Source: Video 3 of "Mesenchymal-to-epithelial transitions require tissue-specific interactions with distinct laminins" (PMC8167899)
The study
The authors use the Drosophila melanogaster embryonic midgut to ask what controls how migrating, mesenchymal cells become a polarized epithelium. They use fixed staining and live imaging of normal and mutant embryos, including mutants for laminins, which are extracellular matrix proteins.

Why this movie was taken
It is an example of the movies used to track migrating posterior midgut (PMG) cells, here in a LanB1 mutant. LanB1 encodes the only laminin β chain, so both laminin trimers are missing. PMG nuclei carry StingerGFP, a nuclear GFP driven by Gal4 (shown in grey; the exact driver is not stated for this movie). Single panel, one z-slice from a live multiphoton stack with 1.5-µm steps, at 25°C. It begins at the initiation of germband retraction, with frames every 2 min; no clock or scale bar is visible in the two frames supplied. Embryos were mounted dorsally or laterally; the orientation here is not stated. A wild-type movie was made for comparison.

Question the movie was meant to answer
How do posterior midgut nuclei move, individually and relative to their neighbours, in an embryo lacking LanB1?

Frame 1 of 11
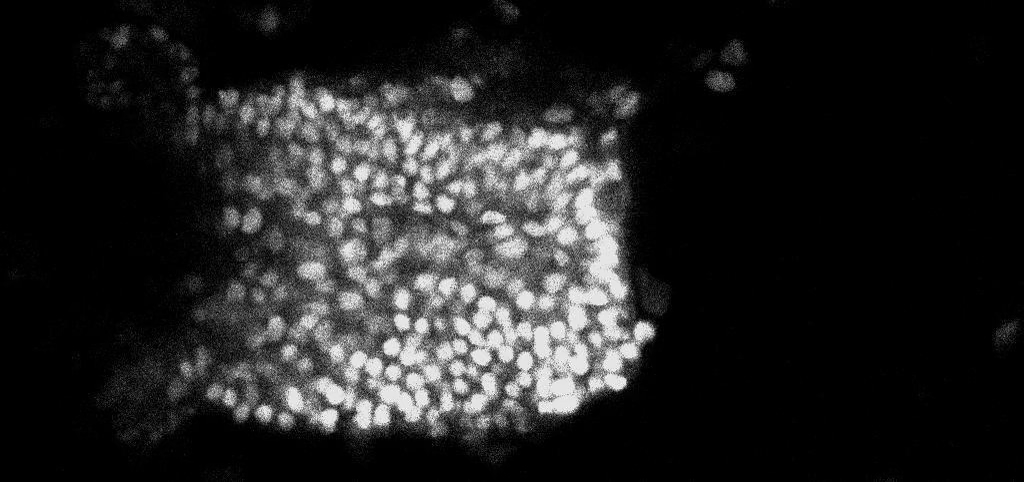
The posterior midgut (PMG) primordium is still a crowded mass of several hundred cells as germband retraction begins. In normal embryos, PMG cells lose their epithelial organisation after invagination and migrate over the visceral mesoderm. Because the germband is folded over, their route first leads toward the tail, round the posterior end, and only then toward the anterior midgut cells. The principal epithelial cells line the mesoderm and the interstitial precursors lie between their layers (PMC4557277). At this stage visceral mesoderm and endoderm supply laminin, while collagen IV and perlecan arrive later (PMC9281564); integrins can grip laminin and read it as a basal cue. Without LanB1 neither trimer assembles, so the movie probes how cells advance, and keep their neighbours, when that matrix is missing.

StingerGFP shows only nuclei, so membranes, protrusions and polarity must be inferred. Bright nuclei pack along both flanks around a dimmer, looser middle, perhaps principal cells around interstitial precursors, though depth also affects brightness in one slice. The primordium ends sharply on one side, with one nucleus protruding slightly. In the wild-type movie made for comparison the cells lead from this end, already as two lateral arms; here the margin is nearly straight. At the opposite end are two dim lobes, one with small nuclei ringing a dark centre, which resemble the hindgut-side epithelium in that movie. A few isolated, fainter nuclei lie well outside; their identity is uncertain. Lack of laminin has not prevented a cohesive primordium from forming.

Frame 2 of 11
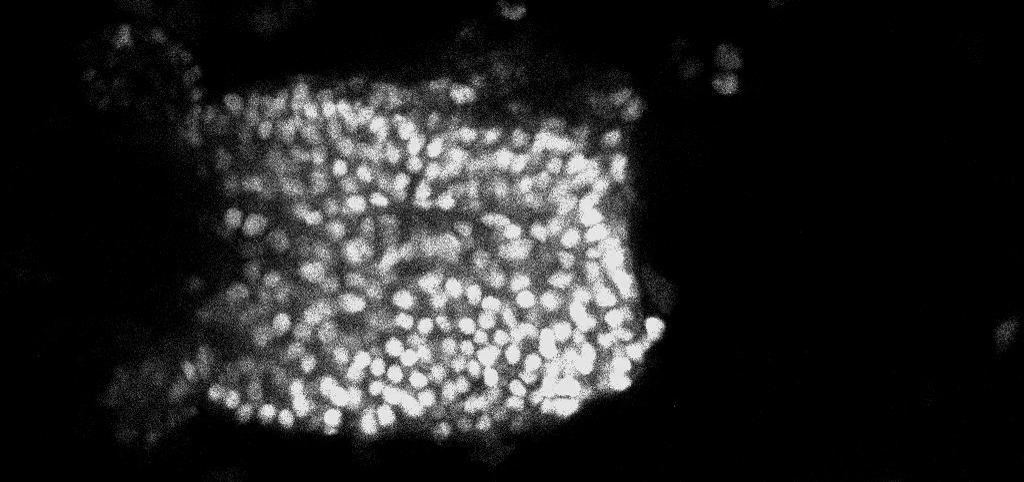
The posterior midgut cells advance a little as a group, moving furthest at the sharp end. The protruding nucleus and much of that margin shift outward by up to about half a nuclear diameter, while many nuclei at the opposite end barely move. This gradient stretches the primordium slightly and argues against simple drift of the embryo, which strengthens the earlier suggestion that the sharp end is the migratory front. Germband retraction could still be deforming the tissue passively, because no mesodermal landmark is marked.

Many recognisable nuclei in the bright flank keep their neighbours, so the cells here move cohesively rather than scattering. The outermost nucleus pulls slightly ahead of its follower, a hint of individual motility at the edge. Without laminin, the cells might get traction from other matrix or from direct contacts with mesoderm and each other, but nuclei cannot show which. One short step also cannot show whether this advance is slower or less ordered than in wild type.

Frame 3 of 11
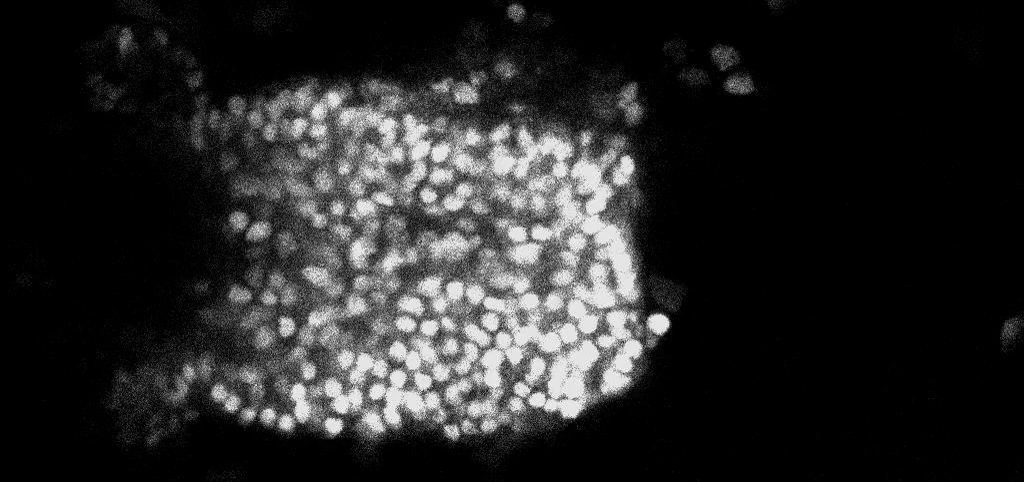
The posterior midgut cells make little advance of their own here. Nuclei at the front, in the flanks and at the rear all shift a fraction of a nuclear diameter the same way, as do some isolated nuclei well outside the primordium. That fits whole-embryo or tissue motion, perhaps including germband retraction, so the earlier claim that a front-to-rear gradient argues against drift does not hold for this interval.

Within that shared shift, nuclei in the bright flank mostly keep their neighbours, including a recognisable row bordering the dimmer middle. Rearrangement is greater at the edge: the protruding nucleus separates slightly further from its nearest follower, probably reflecting weak individual motility or loose contact there, though tissue strain could do the same. An elongated nucleus near the middle fades, most likely by leaving this slice. So without laminin, cohesion persists in the flank, but sustained collective advance is not yet evident.

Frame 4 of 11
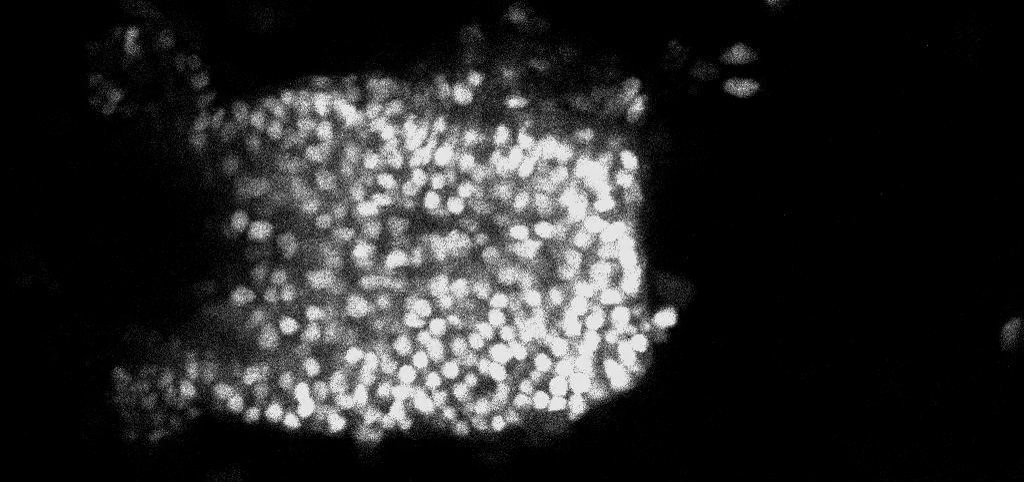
The posterior midgut cells shift mostly together, but unevenly. The sharp end and the brighter flank move most, the protruding nucleus by roughly a third of its diameter, while nuclei at the opposite end and a distant isolated nucleus barely move. This weakens uniform embryo drift for this step. The bright flank also moves slightly toward the midline as part of the other flank edges the opposite way, probably mild tissue narrowing from retraction or cell crowding.

Neighbour relations loosen locally. Spacing changes along the row bordering the dim middle, two nuclei at the sharp margin separate, and the protruding nucleus gains a little more on its follower. Weakened contacts or individual motility could explain this, as could small depth changes.

The two dim lateral lobes at the opposite end creep the same way by about a fifth of a nuclear diameter. They are probably hindgut-side epithelium still joined to the trailing midgut, so their movement reports how far retraction carries the rear rather than migration of an arm.

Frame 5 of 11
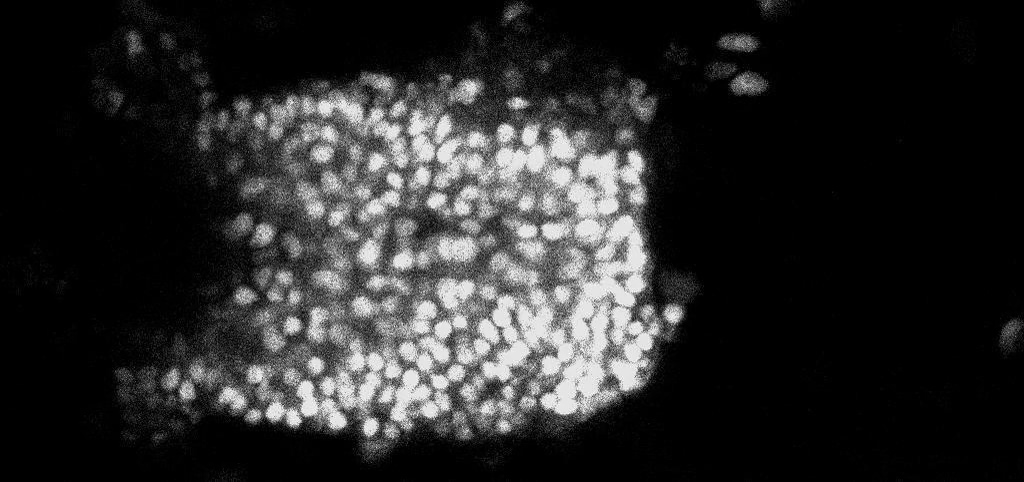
The posterior midgut cells still move as a cohesive mass, while the primordium stretches slightly along its long axis. Nuclei at the sharp end and in the adjoining midline shift outward by up to about half a nuclear diameter, those further back by less, and a distant isolated nucleus barely moves, so whole-embryo drift alone does not explain it. Retraction-driven strain, or active movement of these cells over mesoderm, remains possible.

Neighbour relations hold well near the middle: a recognisable pair there travels together with its spacing almost unchanged. In the bright flank, several nuclei appear, brighten or blur between persistent neighbours, more likely cells shifting in depth than dividing, since no mitotic figures are evident. The protruding nucleus dims as if leaving the slice and gains little on its follower, which weakens the case for it as an independently migrating cell.

The probable hindgut-side lobe behind the bright flank shows more of its nuclei and moves slightly with the rear, most likely by coming into the slice. At the leading margin no lateral arm has formed: without laminin, the front is still broad and nearly straight.

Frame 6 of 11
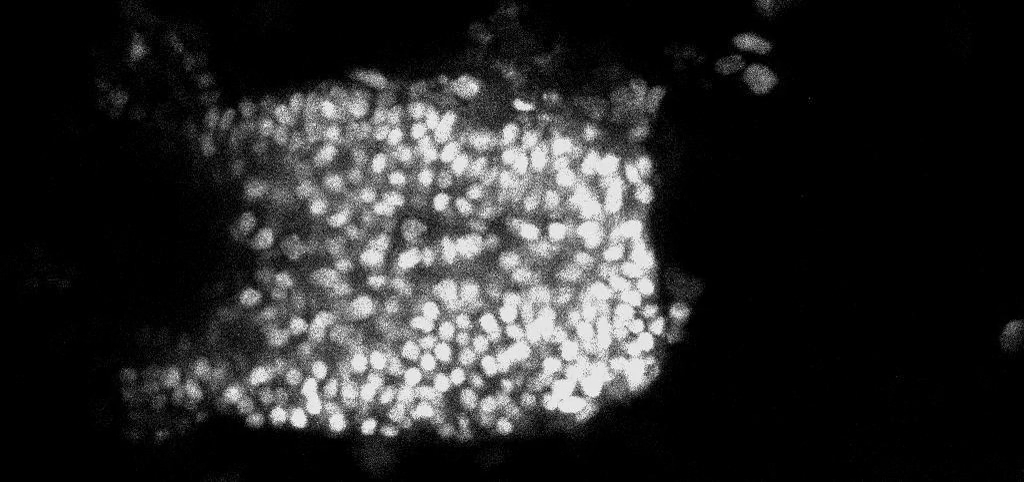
The posterior midgut mass keeps moving toward its sharp end, with displacement largest at that margin. Margin nuclei move about a third of a diameter, while many nuclei in the bright flank's interior move much less. Isolated nuclei beyond this end move roughly half a diameter the same way, and the most distant one stays put. Retraction pulls the midgut toward the tail and the early migratory route runs the same way, so direction alone cannot separate carriage from crawling.

The dim lobe behind the bright flank shifts with the mass by a similar small amount. If it is hindgut-side epithelium, as its arrangement suggests, its step estimates what retraction gives the rear, and the margin gains little beyond that here.

Recognisable pairs and triplets still travel together, with small spacing changes among midline nuclei. Local cohesion thus persists without laminin, and the protruding nucleus gains no clear lead over its neighbours.

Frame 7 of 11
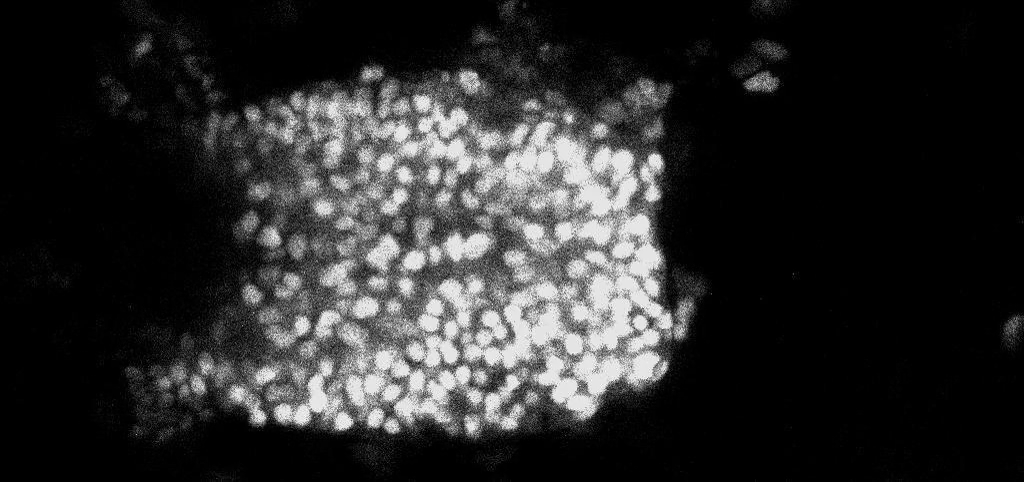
The posterior midgut cells are again carried toward the sharp end, and both dim lobes at the trailing end go with them. Nuclei at that end and in the flanks shift by about a third of a nuclear diameter, the lobes by slightly less or the same, and those at the sharp margin by up to half or slightly more. The primordium therefore stretches only modestly on top of a shared displacement. The distant isolated nucleus barely moves. Germband retraction probably supplies the shared part, and the small extra step at the margin is where active migration could show, though uneven strain could produce it too.

Neighbour relations remain largely intact: two midline nuclei keep their spacing, and the margin advances as a continuous row. Behind the pair, a blurred cluster resolves into two brighter nuclei. The protruding nucleus dims strongly without gaining a lead, while a fainter neighbour just behind it becomes equally visible. These changes probably reflect movement in depth. Loss of laminin has still not scattered these cells, though lasting cohesion could also mean that migration is impaired.

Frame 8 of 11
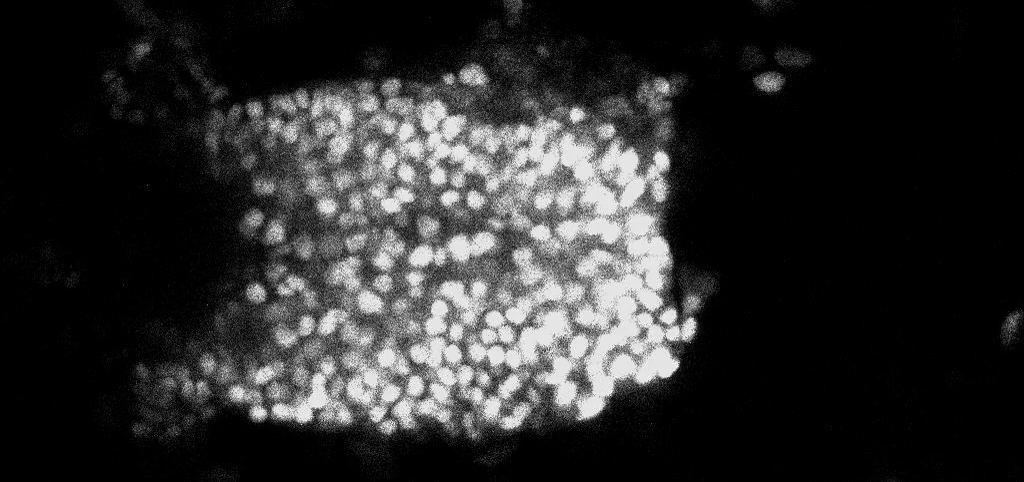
The posterior midgut cells continue toward the sharp end, but unevenly. Nuclei at the opposite end and in the midline pair shift by about a third of a nuclear diameter, the corner of the sharp margin beside the bright flank bulges by about half, and cells along the outer edge of that flank, further back, barely move. The tissue therefore shears and stretches locally instead of advancing as a block. Both trailing lobes move little.

Between the bright flank and the midline, a small cluster sharpens but keeps its arrangement, consistent with cells shifting together in depth. The protruding nucleus stays dim at the very edge. Its formerly fainter neighbour, just behind it, brightens and becomes the outermost bright nucleus. The two swap prominence without either leaving the margin, which favours movement through the slice over detachment.

The three isolated nuclei rearrange, one moving a little over one diameter and looking flatter while another moves less. Such unequal steps suggest that they are partly independent of the midgut mass.

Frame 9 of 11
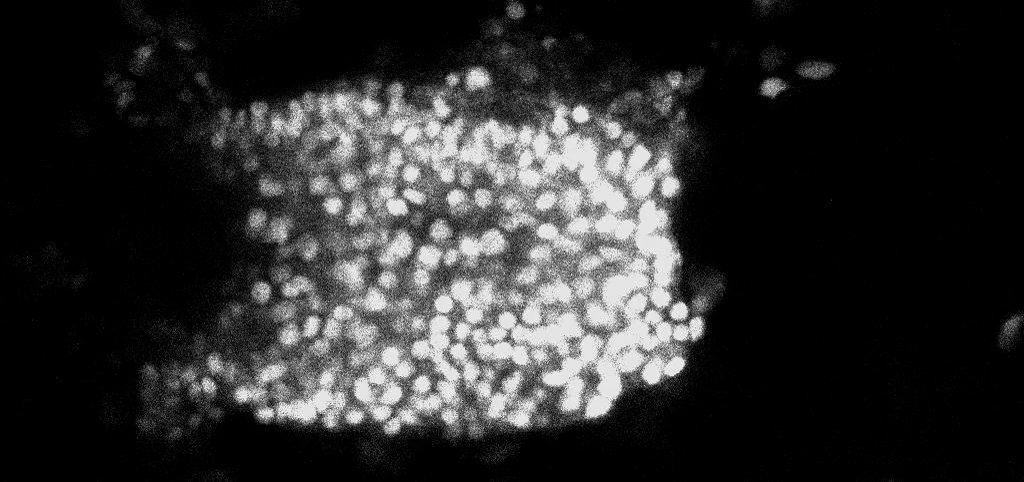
The posterior midgut cells keep moving toward the sharp end, and some near the bright flank now loosen from one another. Nuclei at the opposite end shift by about a quarter of a diameter, the midline pair by about half and the margin by half or slightly more, so the primordium continues to stretch slightly. The trailing lobe behind the bright flank follows the mass, as a hindgut-side attachment carried by retraction would. The leading margin stays broad, with no arm emerging.

The small cluster that kept its arrangement last time spreads: its upper two nuclei outpace nearby nuclei, while the lower ones blur. This could be modest cell intercalation or a change in depth. The midline pair keeps its spacing, and the outermost bright nucleus gains nothing on its follower, so the loosening is local.

Outside, the flattened isolated nucleus moves more than a diameter, leaving its companion behind. This supports independent motility. It could be a cell carrying the midgut driver that runs ahead of the mass; a hemocyte is less likely, because in other work these reach the endoderm only after migration is complete (PMC9281564).

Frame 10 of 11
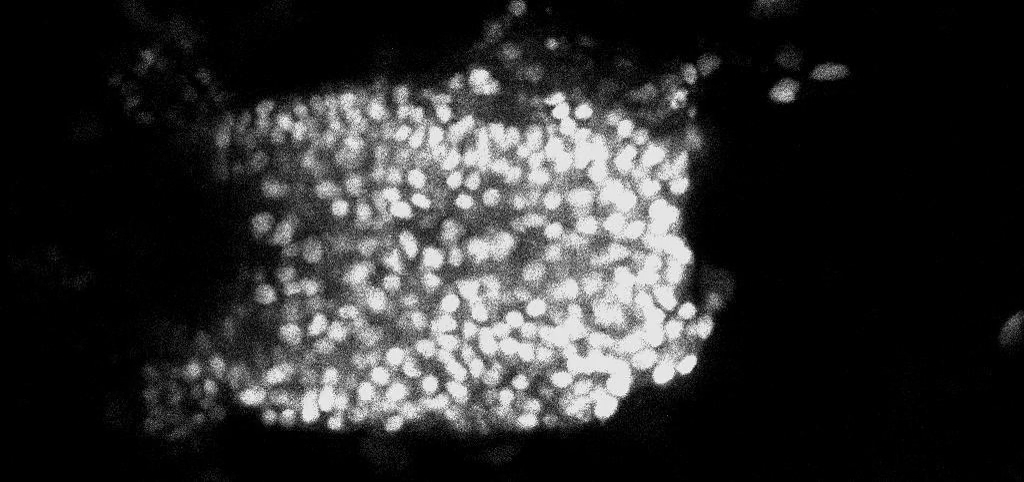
The posterior midgut cells continue to move toward the sharp end as a cohesive mass, while contacts near that margin reshuffle. Nuclei at the opposite end shift by about a quarter of a diameter, and the midline pair and most margin nuclei by about half. Between them some nuclei move less, so the strain is uneven rather than a smooth front-to-rear stretch.

Near the bright flank's margin, the crowded cluster reorganises around a broad, blurred nucleus. Local intercalation or cells crossing the slice could produce this. The midline pair and two adjacent margin nuclei keep their partners, so rearrangement remains local. The follower of the outermost bright nucleus fades, again suggesting movement in depth.

The trailing lobe behind the bright flank nearly holds its tip while its base is drawn toward the mass. If it is hindgut-side epithelium, its connection to the midgut is probably being stretched passively as retraction proceeds.

Outside, the flattened nucleus and its companion now move together in the tissue's direction, weakening last step's case for independent motility.

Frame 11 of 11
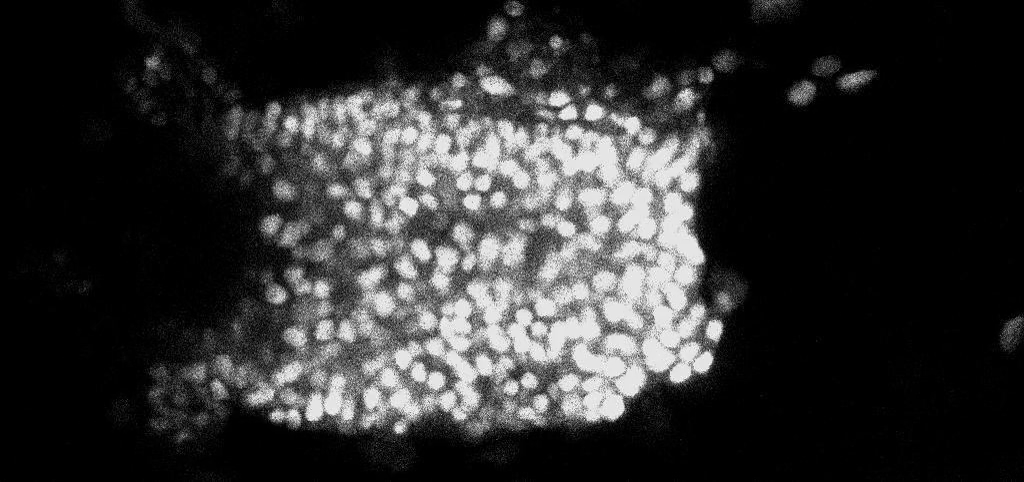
The posterior midgut cells continue toward the sharp end as one mass, in their largest step so far. Nuclei at the opposite end move about half a diameter and the midline about two thirds. The corner beside the bright flank moves nearly a full one: its two adjacent nuclei advance together and gain slightly on the outermost bright nucleus, so that nucleus is no independent leader. The original protruding nucleus stays dim just beyond it and keeps pace.

Behind this corner, the crowded chain opens into separate nuclei and the broad, blurred nucleus sharpens into a compact shape. That favours movement in depth last step, though this local spreading could include intercalation. The midline pair stays together but rotates slightly, suggesting shear.

Both trailing lobes follow the mass by a third of a diameter or a little more. The leading margin remains broad, with no arm outgrowth. The three isolated nuclei all move the tissue's way, by unequal amounts of one to two diameters, perhaps combining transport with their own motility. Without laminin, then, cohesion persists with local neighbour exchange. The rear's step probably reports retraction, and only the margin's small excess over it could be active advance.

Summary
Posterior midgut cells normally migrate over visceral mesoderm as two lateral groups and repolarise into gut epithelium, with laminin at that interface. In this LanB1 mutant the cells form a cohesive primordium and stay together for the whole 20 min.

The sharp margin moves roughly four nuclear diameters and the opposite end about two, so the primordium lengthens slightly, by about a tenth. The sharp end is the migratory front: in the wild-type movies the cells lead from this end, toward the tail and then round it, while hindgut-side epithelium trails. The two dim lobes at the rear match that epithelium and are carried along by about two diameters. Germband retraction probably supplies this shared movement, although no mesodermal landmark is marked.

Neighbours hold best at the rear throughout. Beside the bright flank's front corner they loosen gradually, most clearly in frames 9 to 11 (16–20 min). I see no clear dispersal or division.

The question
The movie answers this in large part when set beside its wild-type counterpart. LanB1-mutant nuclei move mainly as a group and in one direction, faster at the front than at the rear (compare frames 1, 6 and 11). In the wild-type example over the same number of frames, with nuclei of similar size, the tracked front moves about eight diameters and the rear about three. The front's gain on the rear is thus about two diameters in the mutant and five in wild type, which suggests weaker migration over and above carriage. The wild-type cells also extend as two lateral arms; the mutant margin stays broad.

Locally, many neighbours travel together, and the midline pair followed through the later frames stays together, while nuclei near the bright flank's margin separate and regroup (frames 9–11). The protruding nucleus never becomes an independent leader: it dims by frame 7, and the brighter nucleus that then stands outermost is its neighbour.

This compares one embryo and one slice of each genotype. Depth and mounting could hide an arm, and depth changes can resemble neighbour exchange. The mutant rear also moves less than the wild-type rear, so slower retraction may contribute.

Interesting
1. The front advances without visible arms. Without laminin the cells may lack the grip to run ahead along the lateral mesoderm, while cell adhesion keeps the mass together. The lanA and wb mutant examples still show tapered leading points, which would fit each remaining trimer giving some traction. I am moderately confident of the difference in these examples, and less so of its cause. Full-volume tracking of midgut and labelled mesoderm in several embryos per genotype would test it.

2. Three isolated nuclei beyond the front change shape and spacing and end up roughly four to six diameters further on, if their identities hold, while a more distant nucleus barely moves. In wild-type Video 1 a few midgut-driver nuclei also lie ahead of the tip, and the marked hemocytes have not reached it, so driver-expressing cells are likelier than hemocytes. I am confident of the movement, not of the identity. Midgut subtype and hemocyte markers with volume tracking would decide.

3. Outside the dimmer flank, a loose cluster of nuclei becomes much more conspicuous: roughly twice as many are detectable by frame 11 as in frame 1. Cells might be leaving the primordium where matrix is missing, but another expressing tissue entering the slice is likelier, since dim nuclei also lie outside one flank in wild type. Confidence is low. Tracing these nuclei backward through the z-stack, in mutant and wild type, would test it.

